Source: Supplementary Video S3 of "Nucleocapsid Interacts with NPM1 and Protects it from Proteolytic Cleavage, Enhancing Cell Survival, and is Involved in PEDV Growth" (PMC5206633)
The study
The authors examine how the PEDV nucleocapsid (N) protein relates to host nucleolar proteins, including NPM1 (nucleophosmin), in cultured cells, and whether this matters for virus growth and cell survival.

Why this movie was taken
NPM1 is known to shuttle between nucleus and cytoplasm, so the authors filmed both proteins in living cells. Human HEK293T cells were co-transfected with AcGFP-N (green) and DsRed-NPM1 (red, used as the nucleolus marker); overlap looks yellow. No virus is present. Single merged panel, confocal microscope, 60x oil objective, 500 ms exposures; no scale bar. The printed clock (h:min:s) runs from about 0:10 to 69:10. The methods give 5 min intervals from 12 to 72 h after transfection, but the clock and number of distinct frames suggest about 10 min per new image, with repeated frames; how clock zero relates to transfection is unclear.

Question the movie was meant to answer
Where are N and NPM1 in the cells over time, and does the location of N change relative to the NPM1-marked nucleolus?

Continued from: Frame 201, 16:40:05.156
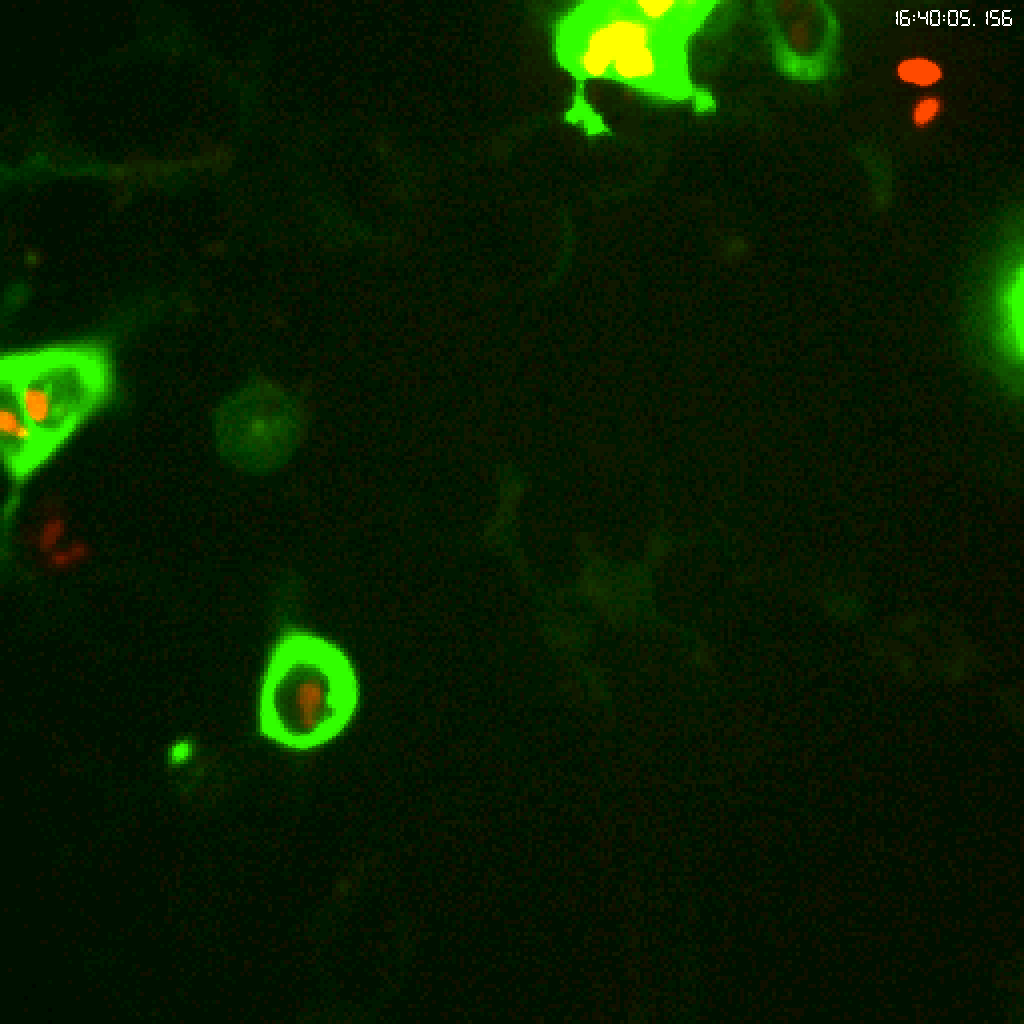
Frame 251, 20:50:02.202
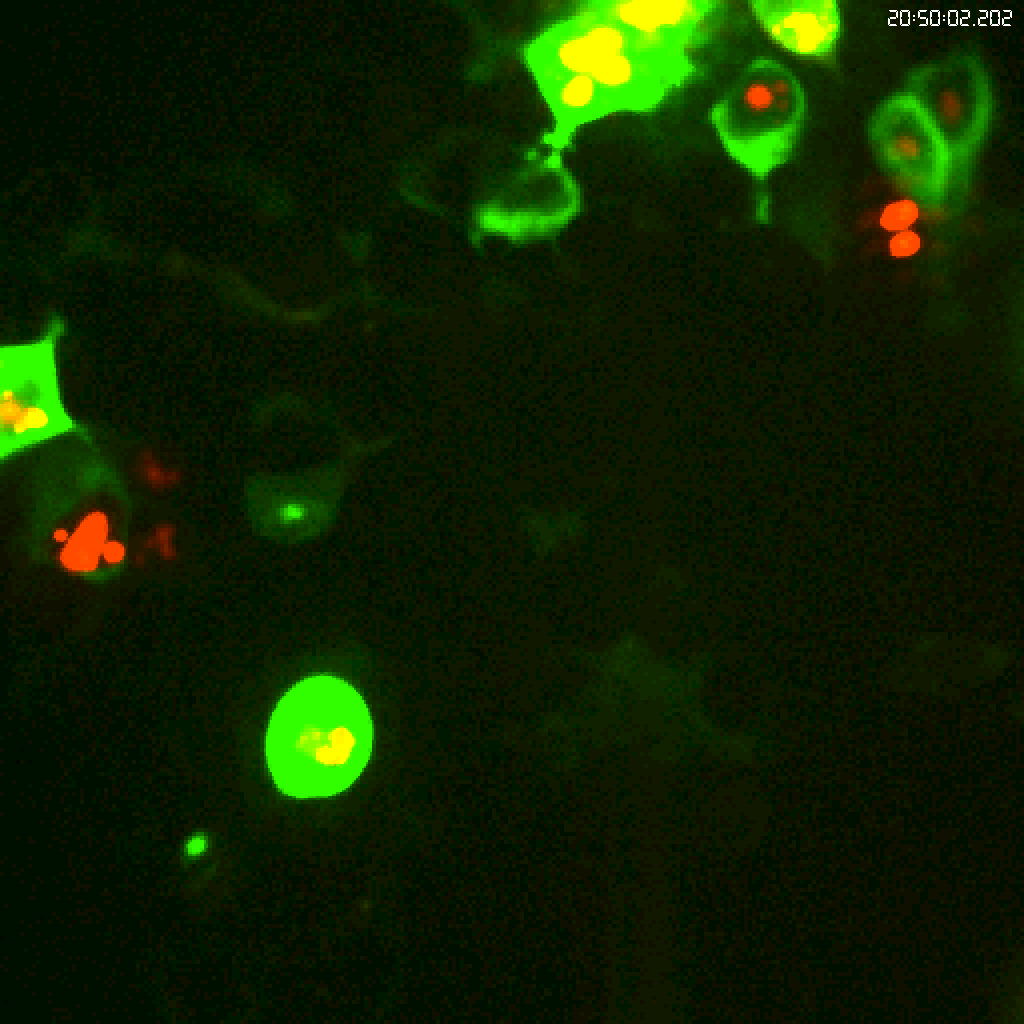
One cell making only visible NPM1 divides beside the N-rich cell that entered near the disc (called the side cell from here, as the first one has largely left view). Its nucleolar bodies dissolve into a faint rounded haze by 17:50. By 18:10 the label lies in two parallel bars, as on separating chromosome sets, and both then round up and regather discrete bodies from about 19:20. This matches known mitotic behaviour: the nucleolus is dismantled, NPM1 joins the layer coating the chromosomes (PMC4032110) and returns as the daughters rebuild nucleoli. NPM1 expression is therefore compatible with division in this cell.

In the lower cell, N signal across the nucleus climbs steadily from about 17:00 to saturation by 20:40, as the cell pulls in its edges and becomes a smooth oval. N over the NPM1 body rises in step without exceeding the nucleoplasm, so this overlap does not show nucleolar enrichment. N may be entering the nucleus, but a thicker cell with saturated N above and below would look alike. Its persisting nucleolus argues against mitosis.

Newly visible cells near the upper edge keep N in a cytoplasmic rim around NPM1 bodies. A strongly NPM1-labelled cell moves in beside the side cell, with a faint N ring around an N-poor nucleus. The dim disc regains one N-positive spot without visible NPM1, again a possible nucleolus or aggregate.

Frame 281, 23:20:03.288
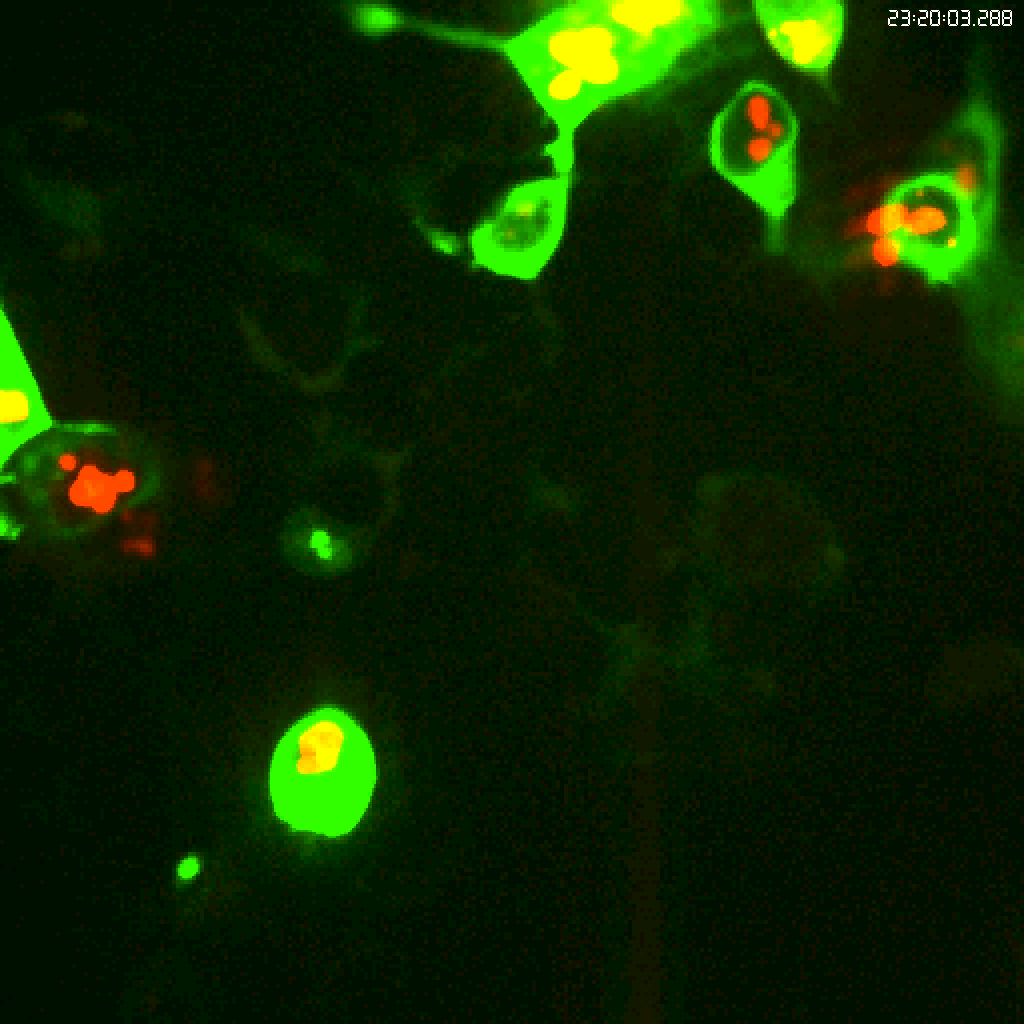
As expression rises, the cells with the clearest nuclei still keep N and NPM1 apart. Near the upper edge, one cell's faint nucleolar spots strengthen into several orange NPM1 bodies inside an N-poor nucleus, while N stays in the cytoplasmic rim. Another rimmed cell moves against a neighbour making mostly NPM1. By 23:20 its N-rich cytoplasm overlaps that neighbour's NPM1, so the yellow there probably comes from two stacked cells. The cell tethered below the large N-rich cell is a possible exception: its nucleus becomes mottled with N and small yellowish spots, which could be nucleolar overlap or cytoplasm above.

In the lower cell, the NPM1 bodies change arrangement and merge into one outline by 23:20, through contact, fusion or nuclear rotation. It briefly sends out short protrusions, so rounding has not stopped its surface activity. In the dim disc, one N spot becomes two, which brighten without visible NPM1. Nucleoli holding N with unlabelled NPM1, or growing aggregates, both remain possible.

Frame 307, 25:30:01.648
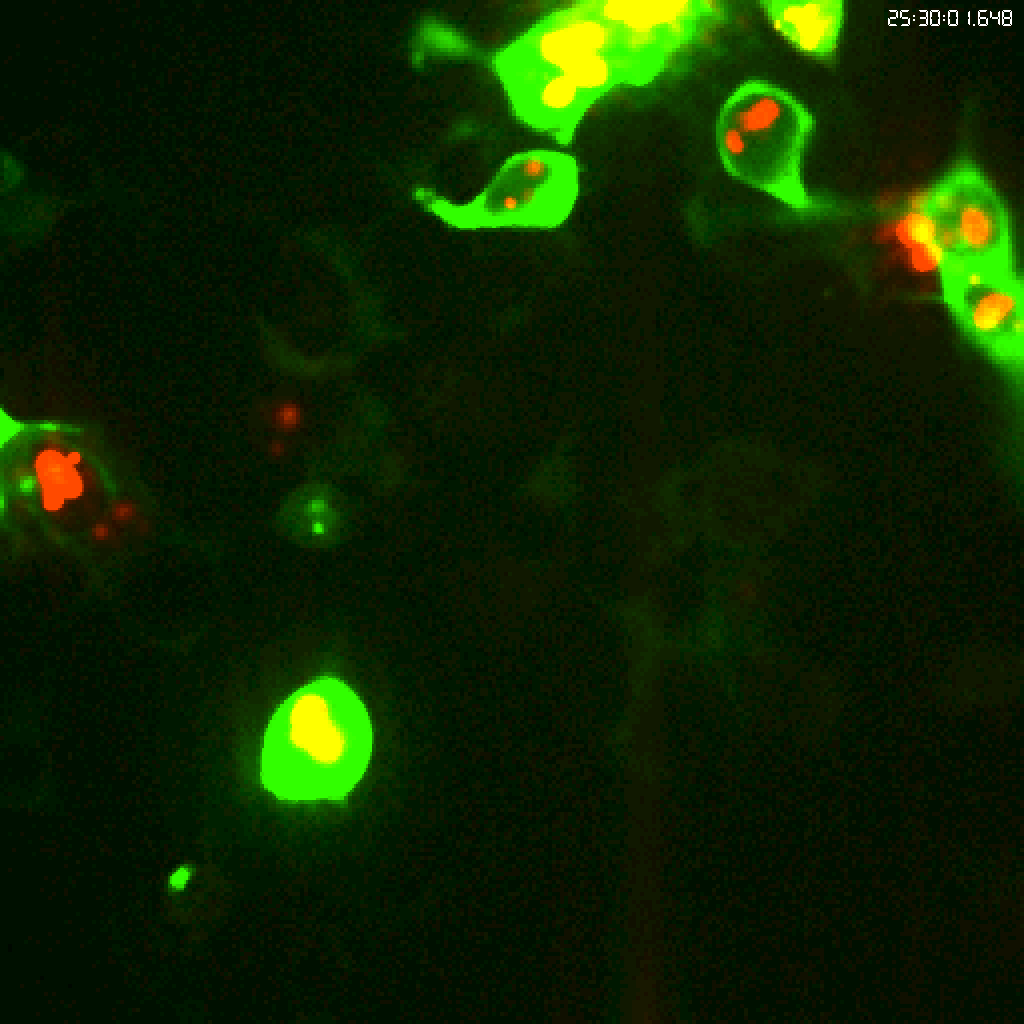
The cell tethered below the large N-rich cell now shows the two proteins mostly apart. Its mottled nucleus clears and its spots become compact NPM1 bodies surrounded by bright cytoplasmic N. N over those bodies, well above the nucleoplasm at 23:30–23:50, falls close to the nucleoplasm's level by 25:10, though slightly higher N persists at a small body. Any nucleolar N here is therefore modest or brief, and focus may contribute. The cell also becomes crescent-shaped, and its link to the large cell is gone by 25:30, consistent with adhesion remodelling.

Beside the NPM1-rich neighbour near the upper edge, the rimmed cell slides past as another N-expressing cell brightens. The pair now have separate NPM1 bodies, while the neighbour's exposed NPM1 is again free of N signal, supporting stacking as the source of much of the overlap.

The lower cell differs: its nucleolar body, mottled at 23:40, is covered by saturated N signal by 24:00 and stays so. N may be accumulating there, but saturated cytoplasm above or below remains possible.

In the dim disc, the paired N spots separate, then dim without visible NPM1. Dispersal, rotation or focal drift could explain this, and it weakens the idea of steadily growing aggregates. Nearby, probably one daughter of the earlier division crawls away while its sister stays beside the NPM1-rich cell.

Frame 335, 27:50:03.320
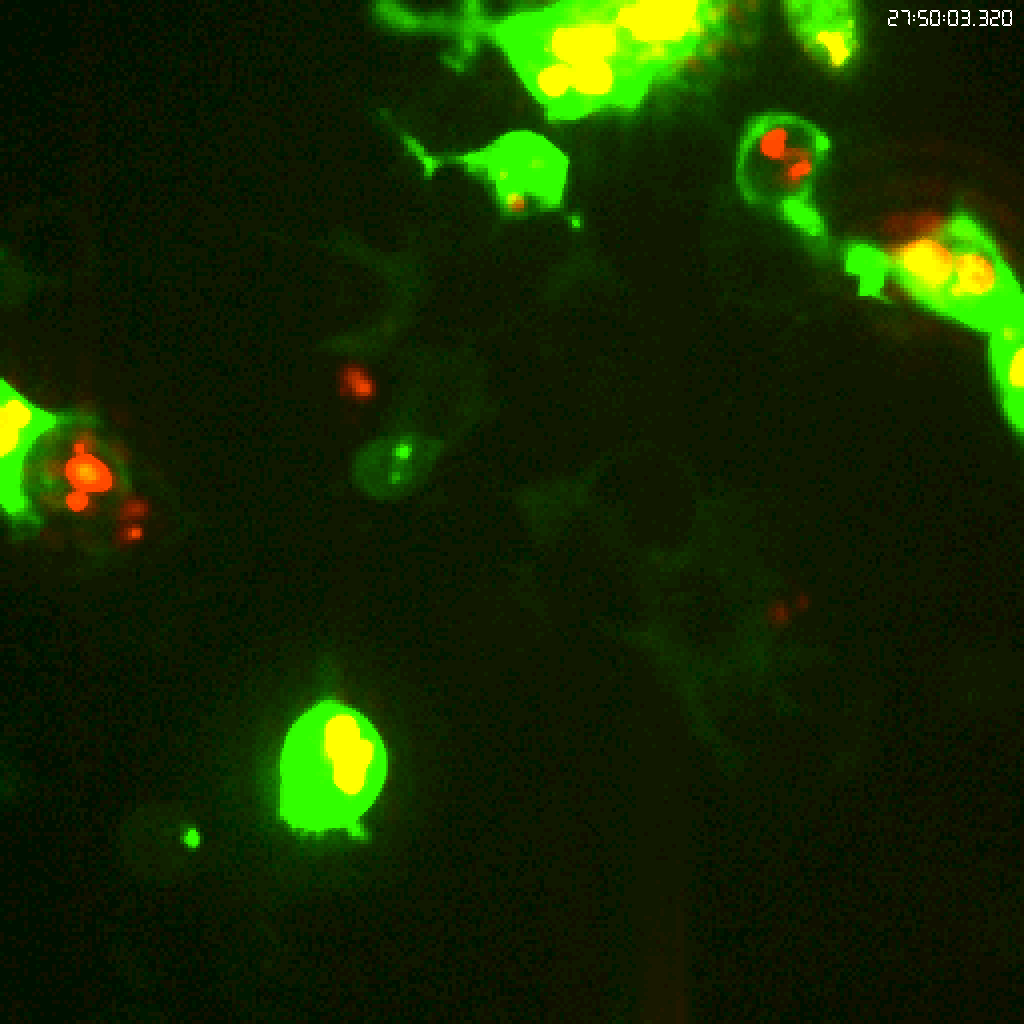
The cell once tethered below the large N-rich cell contracts, and its N-poor nucleus disappears from view. Its body becomes small and angular by 26:40, with thin processes left behind, and bright N covers all but one NPM1 body by 27:50. N could be entering the nucleus, but this same nucleus was mottled earlier and then cleared. That reversibility favours N-filled cytoplasm stacking over it as the cell thickens, and weakens the case for N entry in the rounded lower cell.

A clearer sign of N entry starts in the NPM1-rich cell beside the side cell. Until 27:20 its faint N forms a ring around an N-poor nucleus. From about 27:30 N signal rises inside that nucleus and over the main NPM1 body, with no saturated N cytoplasm covering it.

The rimmed cell stays thin-edged and keeps NPM1 bodies in an N-poor nucleus, although they rearrange, probably through nuclear rotation. In the adjoining pair, N spreads over the NPM1-rich neighbour as a lobe extends toward the rimmed cell, again consistent with overlap between cells.

The dim disc elongates and moves, carrying its N spots along. They brighten again without visible NPM1, so they lie in a motile, apparently living cell; nucleoli or aggregates remain possible. Elsewhere, a dim cell gains faint NPM1 bodies, showing that expression is still starting.

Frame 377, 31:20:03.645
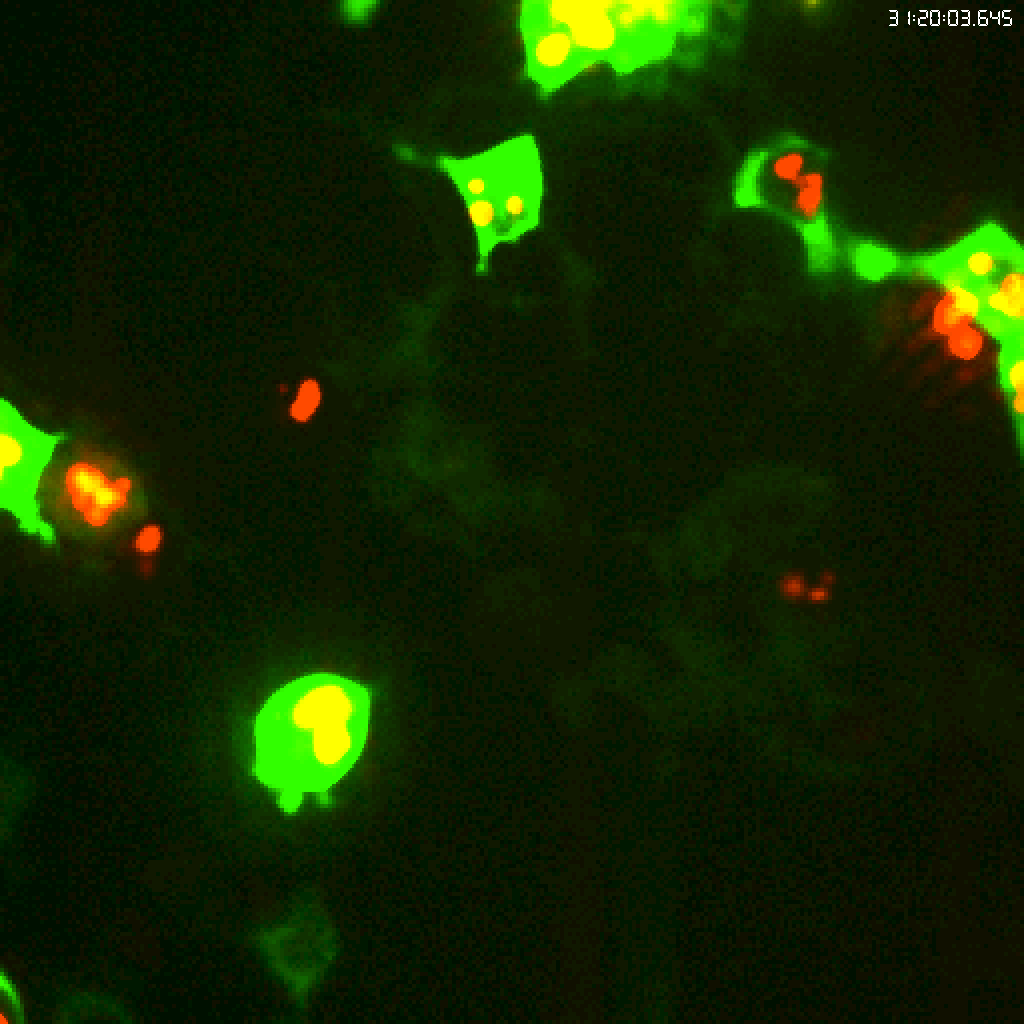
N now gathers in the nucleolus of the NPM1-rich cell beside the side cell. Its N ring gives way to N throughout the nucleus by 28:10, and a core inside the main NPM1 body climbs to saturation by 28:40 and broadens by 31:20. The core is more than three times as bright in N as the surrounding nucleoplasm, and no saturated N cytoplasm lies over it, so stacking cannot explain it. The diffuse NPM1 signal stays flat as nuclear N rises, which argues against DsRed bleed-through; green-emitting immature DsRed is less likely but not excluded. AcGFP-N is too large to diffuse through intact nuclear pores (PMC3970149), so N was probably imported or the nuclear barrier weakened. Its confinement to part of the body suggests a preferred inner nucleolar region. NPM1 was already abundant there hours earlier, so its presence alone did not recruit N.

A nearby NPM1-bright cell shows no N signal above NPM1's own. In the adjoining pair, the neighbour's NPM1 is uncovered again from 29:40, supporting stacking. The once-tethered cell re-spreads, revealing three NPM1 bodies and, briefly, part of an N-poor nucleus.

The dim disc loses its N spots and outline by 29:00, leaving only a broad dim patch nearby, and the dot near the lower cell fades by 30:10. Movement out of focus, N release from the nucleus or cell rupture could explain this. A new N-ringed cell appears by 29:40, so expression is still starting.

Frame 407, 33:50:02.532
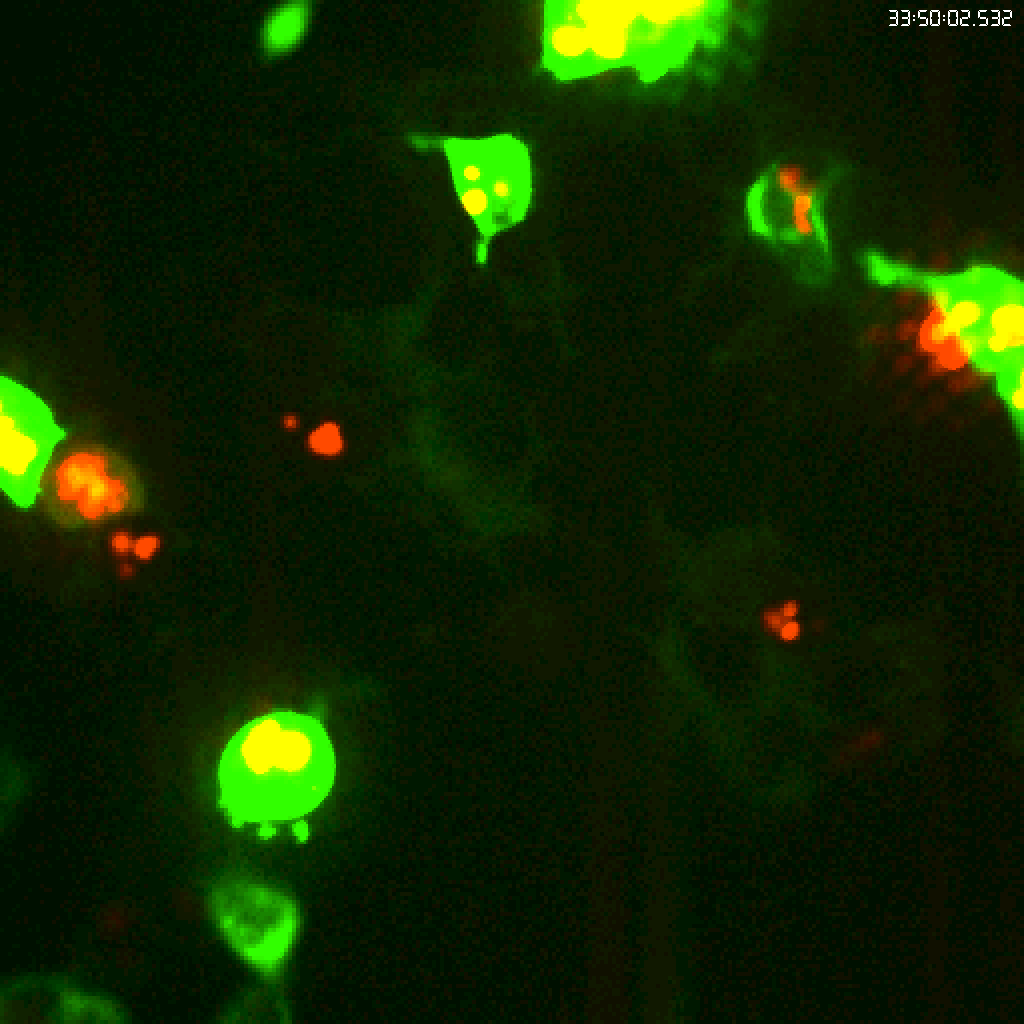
N stays in the nucleolus of the NPM1-rich cell beside the side cell. Its core dims a little and becomes less regular from about 32:10, yet at 33:20 it is still more than twice as bright in N as the nucleoplasm around it, and it remains visible at 33:50. Some N may have left, or the nucleolus may have turned or shifted in focus, but the pool is lasting rather than a brief flicker. It stops growing, so steady N accumulation is not supported.

The lower cell's two-lobed nucleolar body swings through roughly a quarter turn while covered by saturated N signal, probably by nuclear rotation. Short surface protrusions persist, so the rounded cell remains active. Below it, the newly N-ringed cell brightens, showing an N-poor nucleus at 33:00 that later looks mottled. No NPM1 is evident there, so N can show this cytoplasmic bias without detectable DsRed-NPM1; endogenous NPM1 is unlabelled.

The rimmed cell loses its visible link to the adjoining pair by 32:40 and withdraws its process, but keeps NPM1 inside an N-poor nucleus. The faint NPM1 bodies elsewhere brighten and cluster, consistent with continued expression and nucleolar rearrangement.

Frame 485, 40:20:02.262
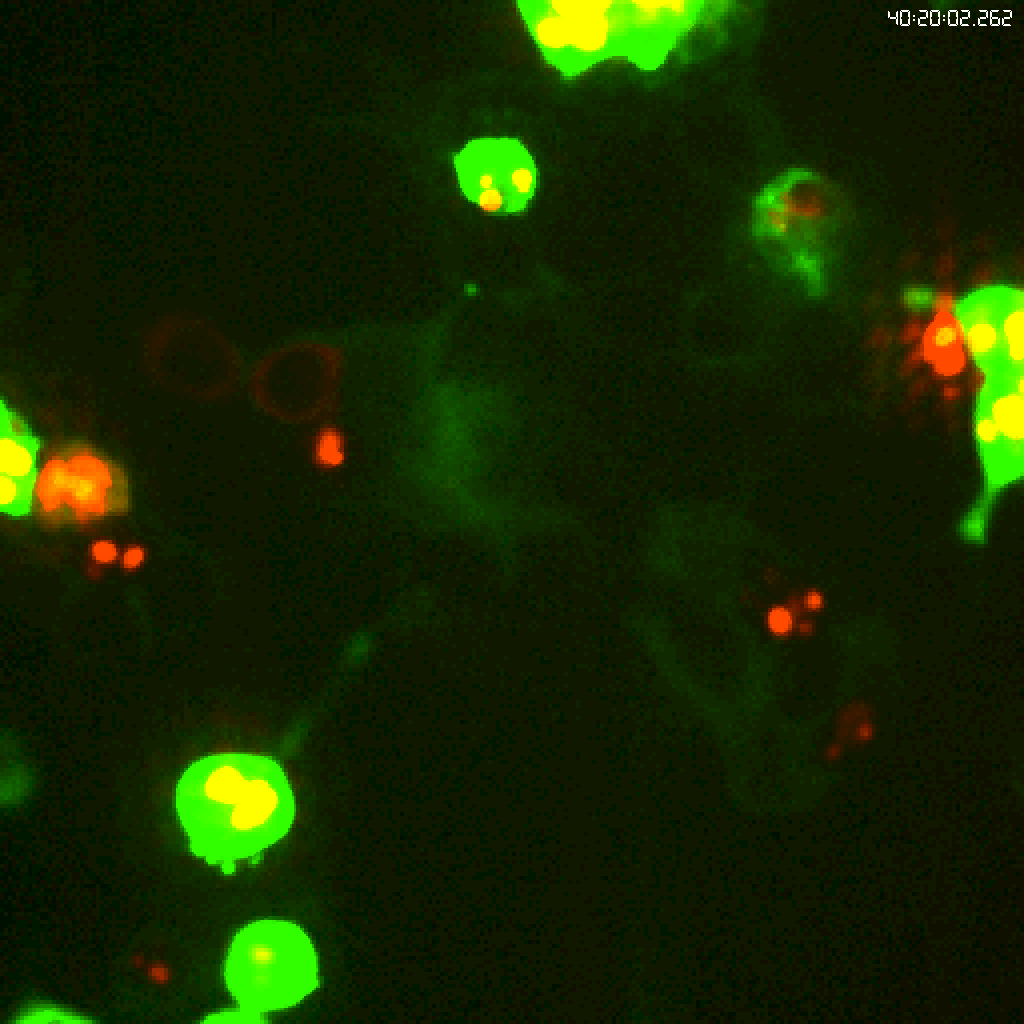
The newly N-ringed cell below the rounded lower cell now follows that cell's course. Its N-poor nucleus is clear at 35:00 and already holds faint NPM1 spots, but N brightens and hides it by 36:00. One NPM1 body stays visible through the N signal and slowly strengthens as the cell rounds, so DsRed-NPM1 is building up in a nucleolus. High N and rounding again coincide with lost nuclear contrast, so overlying cytoplasm can explain this as well as N entry.

The NPM1-rich cell beside the side cell keeps its nucleolar N core, still about twice the nucleoplasm's level, while diffuse NPM1 around it increases. N and NPM1 thus share this nucleolus for many hours.

The once-tethered cell retracts its trailing process and rounds, leaving a small N-positive fragment. Its nucleus shows as an N-poor patch at 37:00–38:10, which favours stacking over lasting N entry.

In the rimmed cell, the NPM1 bodies dim to a haze while N becomes patchy around them. NPM1 may be leaving the nucleolus under stress, or the nucleus may be leaving focus.

Elsewhere NPM1 bodies brighten without visible N. Two faint NPM1-channel rings emerge from about 39:40, possibly defocused nucleoli or peripheral label in dim cells; their identity is unclear.

